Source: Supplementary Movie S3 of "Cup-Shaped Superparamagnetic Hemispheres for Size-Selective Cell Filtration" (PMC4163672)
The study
The authors make "magcups", hollow hemispherical superparamagnetic microparticles of stacked nickel (2 nm) and silicon dioxide (15 nm) layers formed on polystyrene spheres that are then burned away. They mix cups of set diameters with cells of the human acute lymphoblastic leukemia line CCRF-CEM (12 ± 2 µm) and test their use for collecting cells by size.

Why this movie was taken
It follows cells after collection. Cells still in magcups were placed in an array of small PDMS chambers, which keep them from drifting away, covered with culture medium, and kept in a stage-top incubator on an inverted microscope. The chambers are the white circles, 30 µm in diameter and usable as a scale. Optical bright-field, greyscale, single panel, no fluorescent marker. One picture was taken every 10 min; each picture lasts 1 s in the movie, so many file frames are repeats. No clock or scale bar is visible in the first and last frames. The magcup diameter used here is not stated.

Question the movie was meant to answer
What happens over time to collected cells and their magcups when kept in culture medium?

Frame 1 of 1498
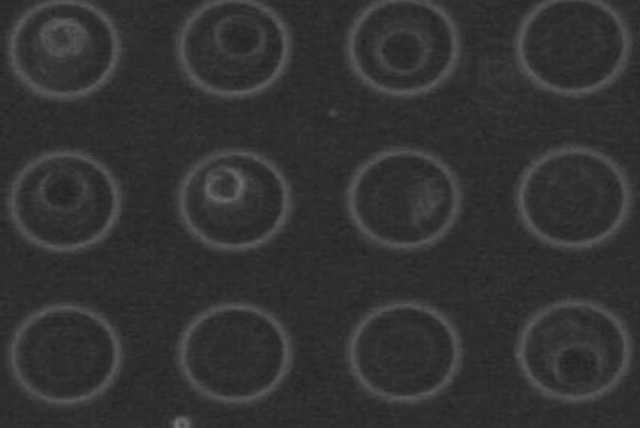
The cells are CCRF-CEM, a T-lymphoblast leukemia line that normally grows in suspension, with each cell kept round by its actin cortex and dividing roughly daily in good medium. A magcup is a passive partner: a cell of matching diameter settles into the hemisphere, and the nickel layers let a magnet pull the pair out together. The experiment now asks whether a collected cell stays intact, grows, divides or leaves its cup, and whether the thin nickel and silica shell lasts in warm, salty medium. Silica can slowly hydrolyse and nickel can corrode in such conditions.

At the start, seven of the twelve chambers hold something clearly visible and five look empty, which offers a background for comparison. Several occupants are rounded, dark-centred bodies with a pale rim, about 13 µm across against the 30 µm chambers, a size that fits a lymphoblast, a cup or both. The close-up shows a compact, bright-rimmed body of about 11 µm, and another chamber holds a brighter, granular one. A faint irregular patch in a third is perhaps a tilted cup or debris. Without a marker, and with cup orientation and focus altering contrast, I cannot yet separate cell from shell or judge viability. No division is evident.

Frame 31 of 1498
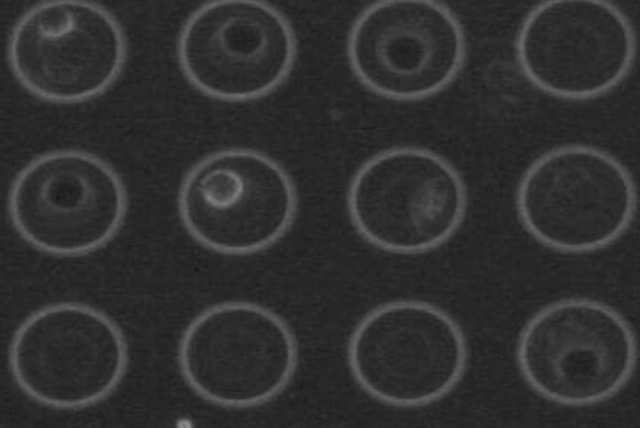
In the first 10 min step, one occupant has shifted within its chamber while the other collected bodies stay put. The granular body in the corner chamber has been replaced by a compact, bright crescent pressed against the wall, about 4 to 5 µm away. This could be a living cell remodelling its cortical actin, or a cell and cup rolling together to show a different face; settling or convection in warming medium could also move it, and one step cannot distinguish these. A very faint rounded outline now shows in the opposite half of the chamber. It could be a cup out of focus, but part of its edge was already faintly visible before the shift, so I do not read it as something the cell has just left behind.

The compact body in the neighbouring row keeps its size, about 11 µm, and nearly its position, so it shows no swelling or division. Its cleaner rim, and the darker centres of the four dark-centred bodies, coincide with a focus change that also thickens the chamber rims, so I do not read them as cell changes or as shell corrosion.

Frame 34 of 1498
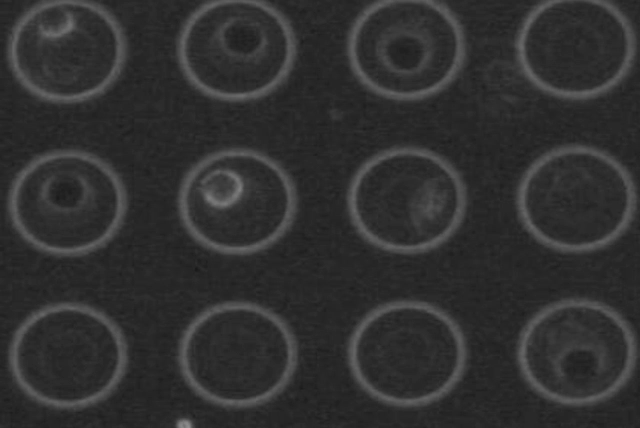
The collected cells and their magcups have not visibly changed, and almost certainly no culture time has passed: each 10 min picture is held for about a second of the movie, so this is very probably the same exposure shown again. The crescent against the wall of the corner chamber, the 11 µm bright-rimmed body and the four dark-centred bodies all keep their positions and outlines. This stillness therefore says nothing about whether the lymphoblasts are quiescent, whether the cups hold them firmly or whether the nickel and silica shells are stable.

It also leaves the corner chamber's earlier shift unresolved. If a living cell is parting from its cup there, later pictures should show the two bodies moving independently or the cell changing shape, whereas a pair that merely rolled should keep moving as one unit.

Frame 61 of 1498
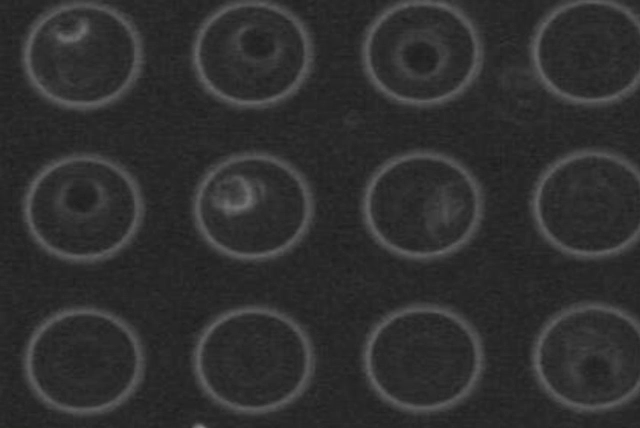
Within the second 10 min step, the bright-rimmed occupant of the middle-row chamber reorganises while its neighbours stay quiet. Its smooth, nearly closed 11 µm outline has become a thicker, uneven crescent with granular material on the side facing the wall and a faint extra arc toward the chamber's middle, spanning about 14 µm in all. A living lymphoblast pushing out its cortex, or starting to shift within its cup, could do this, since actin remodelling and blebbing take seconds to minutes. A cup and cell tilting together could also show a new face, so I cannot call it release, and there is no sign of two daughter cells.

Allowing for a drift shared by the whole array, the corner crescent has held its place against the wall, which gives no support to continuing separation there. The four dark-centred bodies also stay fixed, so focus alone poorly explains the one local change. They may be firmly settled pairs or empty cups. No shell loss is evident.

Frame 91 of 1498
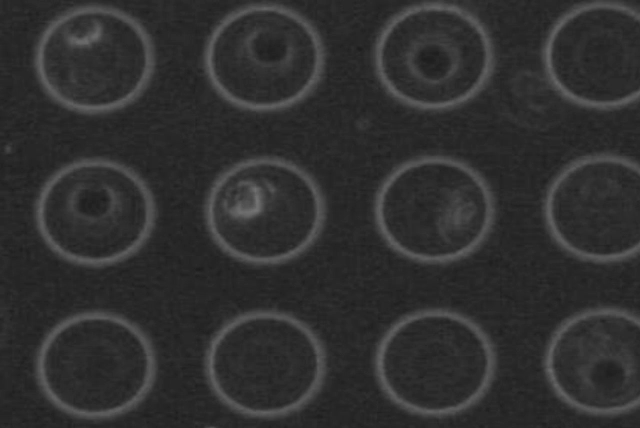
In this third 10 min step, the middle-row occupant keeps changing shape without moving through its chamber. Once the shared drift of the array is discounted, its centre stays put, but its smooth crescent becomes more angular, brightest along the side facing the chamber's middle and the lower edge, with granular material still toward the wall. A lymphoblast remodelling its cortex in place could do this, though a cell and cup tilting slightly would look similar. The faint outer arc has persisted, which argues against a single bleb, since blebs in other cells usually retract within a few minutes. It is more probably a lasting boundary, such as a cup rim or second surface, or an optical fringe.

The corner crescent and the four dark-centred bodies hold their places, so separation in the corner still gains no support. The faint body in the neighbouring chamber shows clearer curved edges, but material outside the chambers sharpens too, so focus may explain it. No division or shell loss is evident.

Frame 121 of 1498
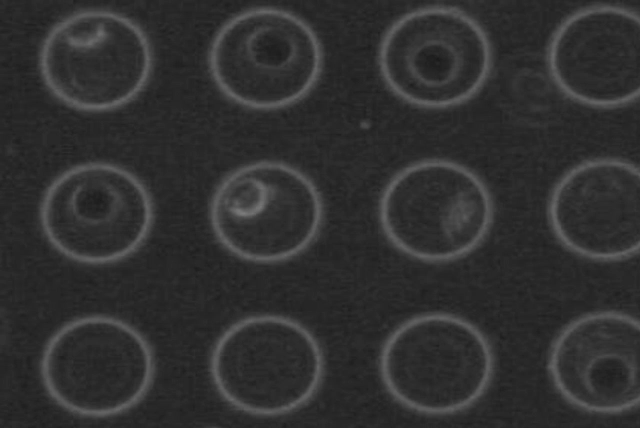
The middle-row occupant rounds up again in this fourth 10 min step: its angular outline returns to a smooth, thick crescent about 12 µm across, with granular material still on the wall side and no travel through the chamber. A lymphoblast whose cortical tension pulls it back toward a sphere could do this, as could a cell and cup rocking back. The outer arc I took for a probably lasting boundary has faded to a smear, so a transient protrusion or an optical fringe now fits better.

The focal plane has clearly shifted, narrowing every chamber rim, so the thin closed rims now visible around the dark-centred bodies are not new structures. They are about 13 µm across, within the range of a CCRF-CEM cell but equally a cup of that size. These bodies hold their places, as does the corner crescent, although it looks flatter and more uneven, perhaps from a small tilt. No release, division or shell loss is evident.

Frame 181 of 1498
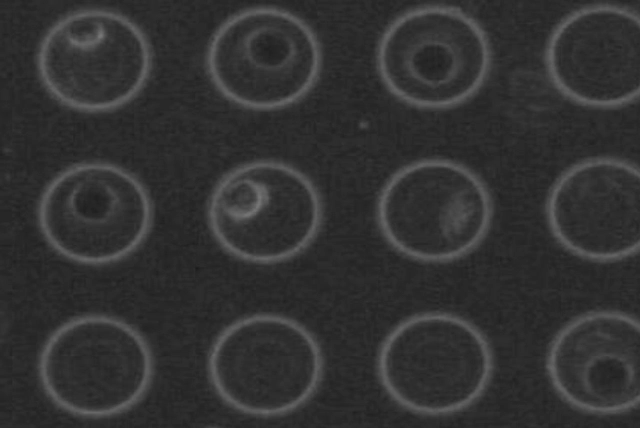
Two occupants keep changing shape over these two 10 min steps, both without leaving their places, so there is activity or rocking here but no release. In the middle-row chamber, the outer band facing the chamber's middle first reappears beside the main rim, then thickens against it. The body becomes a more closed ring of about 13 µm, with less granular material toward the wall. Because this band has returned on the same side, I withdraw my preference for a transient protrusion: a lasting second surface, such as a cup edge beside a cell, is at least as likely, though repeated protrusion remains possible.

The corner crescent curls from a flat, uneven band into a rounder U that stays open toward the wall, then holds that shape while one end brightens. This brings it back close to its outline at 10 min. A lymphoblast tightening its cortex could do this, but so could a cup rocking slightly to show more of its rim. Fading of faint material outside the chambers suggests that focus contributes too. The four dark-centred bodies stay fixed, and neither division nor shell breakdown is evident.

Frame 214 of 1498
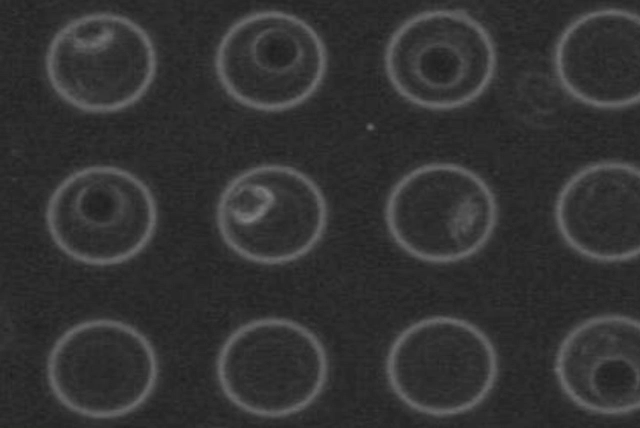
The middle-row occupant loses its roundness again in this 10 min step while staying where it sits, so its shape is alternating rather than progressing toward release. The nearly closed ring becomes an angular, obliquely drawn-out outline, still about 12 to 15 µm across, and the separate outer band is replaced by a blunt corner on the side facing the chamber's middle. A lymphoblast repeatedly contracting and relaxing its actin cortex could alternate in this way, probably while partly held by a rigid cup. A pair rocking in place remains possible. Chamber rims are narrow again, much as when this body looked smooth at 40 min, so focus alone is a poor explanation for the angular shape.

The corner body broadens into a longer, thicker band along the wall, about 12 to 14 µm across, which gives no support to a steady rounding-up there. The dark-centred bodies hold their places, their fuller rims returning with the focus. No division or shell breakdown is evident.

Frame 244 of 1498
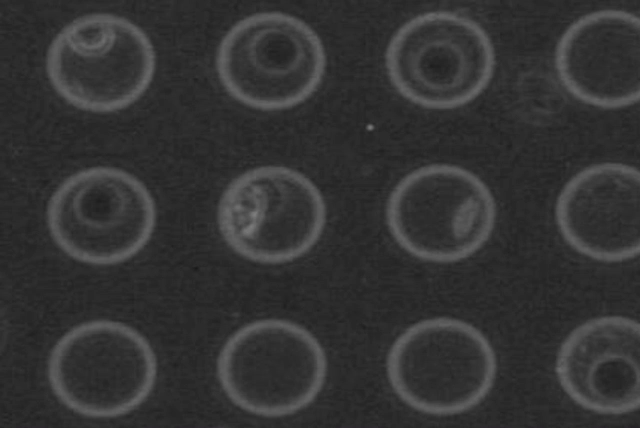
The middle-row occupant makes its largest shape change so far in this 10 min step, drawing out along the chamber wall instead of rounding up again. Its 12 to 15 µm angular outline becomes a granular, curved body about 18 µm long, with a faint separate arc toward the chamber's middle. That length exceeds one round 12 µm lymphoblast, so rocking of a compact pair now explains it less well. A living cell deforming and bulging partly out of a rigid cup probably fits better, and the faint arc could be a cup edge. Blebbing of a dying cell could also give this lumpy texture. My reading of simple alternation is therefore weakened, though release is not shown.

The corner body turns from a flat loop into nested arcs, perhaps a cup rim around a cell, and the diffuse patch beside the middle-row occupant's chamber becomes a defined oval of about 14 µm. Thicker chamber rims mean focus may contribute to both. The dark-centred bodies stay fixed, with no division or clear shell breakdown.

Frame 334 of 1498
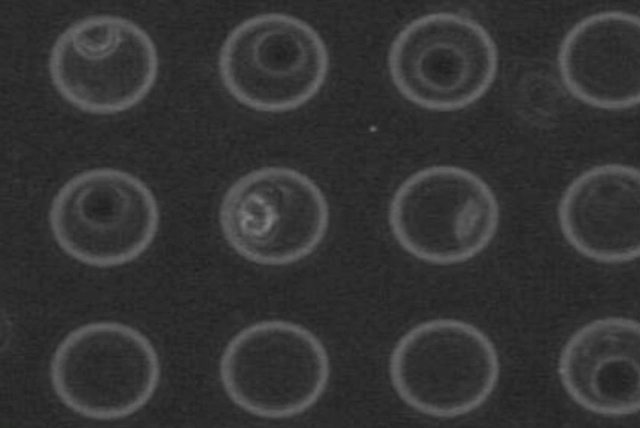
The middle-row occupant pulls back into a compact body over these three 10 min steps, and in doing so uncovers part of the place it had occupied. It first contracts into a bright ring about 9 to 10 µm across, still trailing granular material to the wall. Beside it lies a rounded clear area about 7 µm wide, bounded on its far side by the faint arc. The cell next draws out sideways over that area, then withdraws again as a granular, uneven ring of about 10 by 13 µm, and the arc is back at the same place. A living lymphoblast relaxing and re-tensioning its cortex best fits such reversible changes, so the 18 µm elongation was not a lasting bulge and a one-way blebbing death is less likely, though the lumpy texture keeps it open.

An arc that stays put while the body slides past it favours a cell moving beside a separate, stationary surface, perhaps its cup, over a pair rocking as one. This is the first hint of partial exit, but full release is not shown. The clear area is no darker than the floor of an empty chamber, so it lacks the dark core of the four fixed bodies.

The corner body's nested arcs blur and return with the thickness of the chamber rims, so I now attribute much of their appearance to focus. The four dark-centred bodies stay put, with no division or shell breakdown.

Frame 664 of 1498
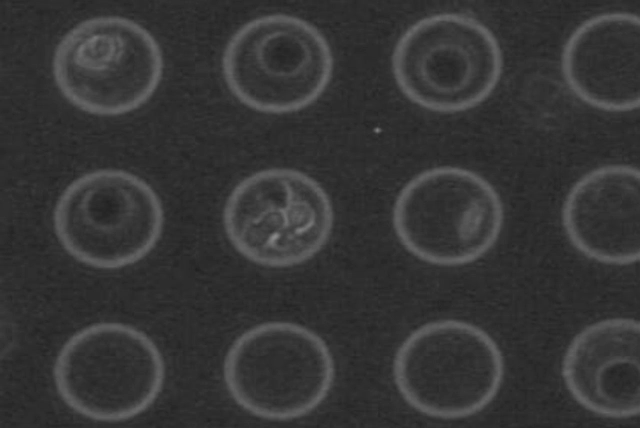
Over about 110 min, the middle-row occupant stops being one compact body. In the first 10 min step it opens into two rounded bodies in contact, about 14 by 10 µm and 9 µm across, reaching the half of the chamber it had not occupied. Together they cover about half again the area of a 12 µm cell, so a flattened cell, a cell beside its cup, or two cells could explain them; division between pictures is possible, but no cleavage is visible. The material withdraws by 160 to 180 min, returns, and ends as several lobes of about 7 µm and bright arcs spread across roughly 20 µm. Because it gathers and spreads again, a live, deforming cell or cells fits better than fragmentation, which remains possible.

A bright curved line now stands beside a rounded clear area, within about 2 to 3 µm of where the faint arc lay earlier. A stationary surface such as a cup edge fits this, but the clear area is only as dark as an empty chamber floor, unlike the fixed dark-centred bodies, so I cannot call it a vacated cup.

The corner body has left the wall and repeatedly changed shape, now forming a ringed oval about 13 µm across. These changes also separate pictures of matching focus, so active cortical remodelling is now more likely there. The four dark-centred bodies have not moved, so drift is a poor explanation, and they fit passive cups or quiescent pairs with no evident shell loss.

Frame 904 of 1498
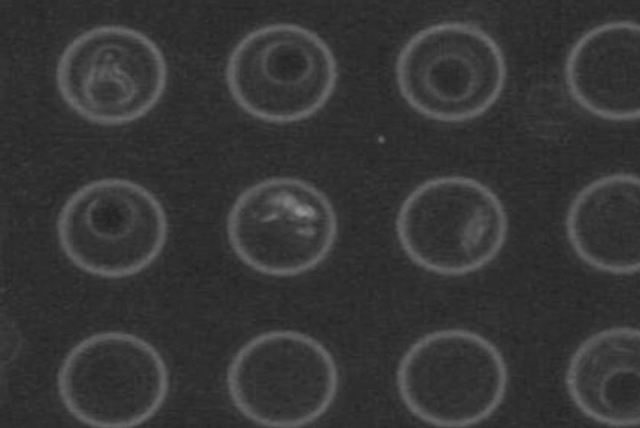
The middle-row occupant loses its rounded outlines over these 80 min, first gradually and then within one 10 min step. Its lobes round into two bodies about 8 to 11 µm across, pressed along a bright shared boundary, like contacting cells, though I saw no cleavage. Next, one 12 µm ring lies beside granular material, and then no outline remains, only bright clumps spanning about 15 µm. A cell rupturing or collapsing and leaving debris or crumpled shell could explain this, as could a cell moving up out of focus or out of the chamber. The curved line holds its place to within about 2 µm for 60 min while the bodies beside it rearrange, which favours a separate, stationary surface. It is lost in the same step in which the clumps gather over its site, so it may be covered rather than gone.

The corner occupant crosses its chamber by about 8 µm, changing shape repeatedly, and ends as a ring with a narrow extension. Since the four dark-centred bodies stay put, an active, deforming lymphoblast is the best explanation; their shells show no obvious breakdown.

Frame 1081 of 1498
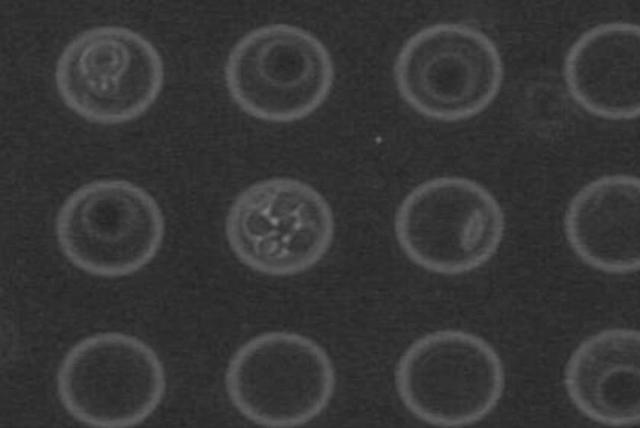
The middle-row occupant regains membrane-like outlines over about an hour, so my suggestion that it had ruptured into shapeless debris now looks wrong. Its bright clumps stay massed against the wall for about 30 min, spread inward, then within one 10 min step open into several rounded bodies, now about four, each 6 to 8 µm across with bright junctions, together spanning some 20 µm. They could be daughter cells, but one lymphoblast should not divide twice in about six hours and I saw no cleavage. Four spheres of that size hold roughly the volume of one 12 µm cell, so large blebs or apoptotic fragmentation is possible, as is several cells collected together. A small pale oval has also appeared against the chamber wall, away from where the curved line stood, and is too faint to name.

The corner occupant spreads to an angular body about 17 µm wide, then contracts to a 12 µm ring trailing granular material in the opposite direction from before. This strengthens the case for a living, cortex-remodelling lymphoblast. The dark-centred bodies stay fixed, their softer rims reflecting focus, with no clear shell breakdown.

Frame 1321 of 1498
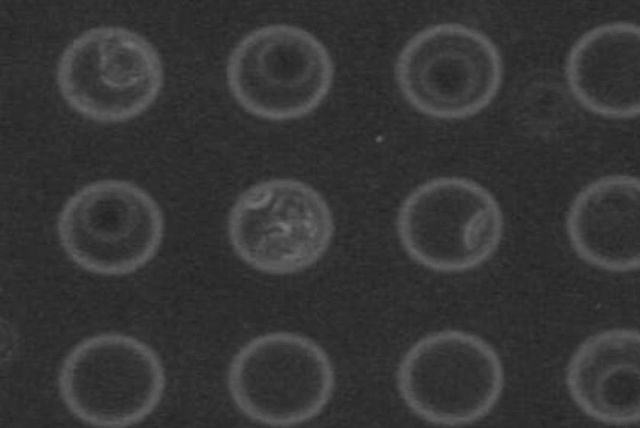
The middle-row occupant now behaves like living cell material beside something it has left behind. Within the first 10 min of this 80 min interval, a bright crescent roughly 7 to 8 µm long stands clear against the chamber wall, where the pale oval had been. It keeps its place to the end while the rest gathers on the far side with a clear gap, rounds, and spreads again across about 20 µm. A cell or cells moving independently of a shed cup, perhaps seen edge-on or partly crumpled, probably fits best and is the strongest sign of release so far. A cell fragment pressed flat there could look similar, as the corner occupant did when it lay as a crescent at its own wall. The four rounded bodies did not persist as separate fragments, so I now think apoptosis less likely than before. Whether there is one cell or several remains unclear.

The corner occupant wanders several micrometres around its chamber, reversing direction and changing outline, which fits amoeboid movement driven by actin. The dark-centred bodies and the lens-shaped body beside the middle-row chamber stay fixed, arguing against flow. No cleavage or obvious shell dissolution is visible.

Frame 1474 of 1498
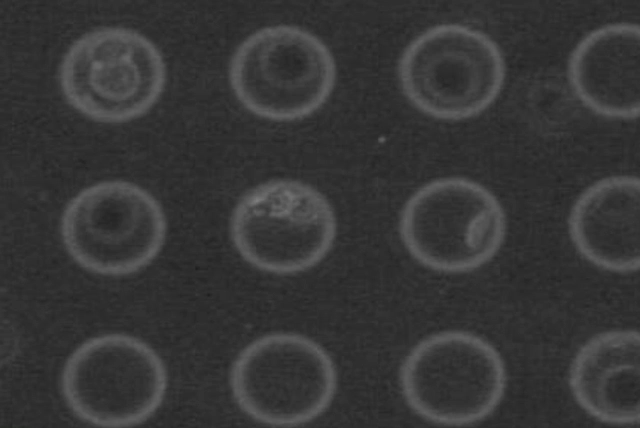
The middle-row occupant, most likely live cell material, crosses its chamber and comes back against the object it had left. For about 30 min it stays opposite the crescent, first as two or three rounded bodies of 6 to 8 µm, then as a denser mass. In the next 10 min step it moves roughly 8 µm to the crescent's side, then condenses into a granular band some 20 µm long. T cells packed in microchannels average about 7 µm/min (PMC6510777), so crawling could easily account for this. The crescent held still during the separation, supporting a shed cup or fragment. A short bright bar remains at its place beside the band, so it is probably still there, partly covered, but lasting release is not shown. The recurring lobes keep several cells possible, and the granularity keeps a dying cell open.

The corner occupant spreads, partly blurred by focus, then gathers into a 13 µm ring with two bright points and a fainter lobe beyond, consistent with cortical contraction. The dark-centred and lens-shaped bodies stay fixed. No cleavage or clear shell dissolution is visible.

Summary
A magcup passively holds a size-matched leukemia cell, whereas a living lymphoblast can deform and move by remodelling its actin cortex. Over about 8 h, the chambers' contents behaved in two ways. Four dark-centred bodies, with rims about 13 µm across, kept their places to within about 0.6 µm, as did a faint lens-shaped body, so they are probably cups or quiescent cell–cup pairs. Two occupants were active. The middle-row one was compact at first (about 11 µm), changed outline from about 20 min and elongated to 18 µm at about 80 min. It recompacted, then by 120 min opened within one 10 min step into two contacting rounded bodies. It withdrew from the far half of its chamber by 160 to 180 min, and from about 220 min usually spread over some 20 µm. It became bright clumps at about 300 min, several rounded bodies at 360 min and a granular band at 490 min. The corner occupant shifted within 10 min, stayed near the wall for about 3 h, then roamed and repeatedly rounded up. Active, living cells best explain both, although no marker confirms viability.

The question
The movie answers this partly. At least two collected occupants probably contained cells that stayed active for hours: they changed shape reversibly and moved while neighbouring bodies stayed fixed (frames 91, 214, 904 and 1474). Release is suggested but not proven. From 80 to 280 min, middle-row material slid past an arc or line that kept roughly the same place when visible. From 370 to 470 min (around frame 1321) it moved independently of a stationary crescent at another part of the wall. Either may be a shed cup or its edge, but neither shows the dark core of the fixed bodies, and by frame 1474 the material had come back and partly covered the crescent. I saw no clear division. The fixed bodies showed no obvious shell breakdown, and their rims kept their size in pictures of matching focus, but these images could not detect thinning or slow corrosion, and crumpling of the middle-row cup remains possible. Cell and cup identities, viability and longer-term fate stay unresolved.

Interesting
First, the middle-row material's footprint grew from about 11 to 20 µm across, roughly doubling in area in pictures of matching focus while the fixed bodies changed much less, and it repeatedly formed lobes. This could mean several cells, one spreading cell, a cell beside its cup, division between pictures, or blebbing and death. I am confident of the spreading but not its cause. A nuclear dye, annexin V and a membrane-impermeant dye, imaged every minute, would separate these.

Second, two occupants became motile while four bodies stayed inert. The inert ones may be empty cups, dead cells or cells firmly held in well-fitting cups. I am confident of the contrast, but with so few bodies not of its cause. A live-cell dye, with cup diameter varied and empty cups as controls, would test this; an actin inhibitor such as latrunculin should stop the movement if it is active.

Third, the corner occupant stayed near the wall for about 3 h before roaming. This might reflect escape from a cup or recovery after collection; my confidence is low. Fluorescently tagged cups, compared with uncollected cells in identical chambers, would show whether roaming begins at release.

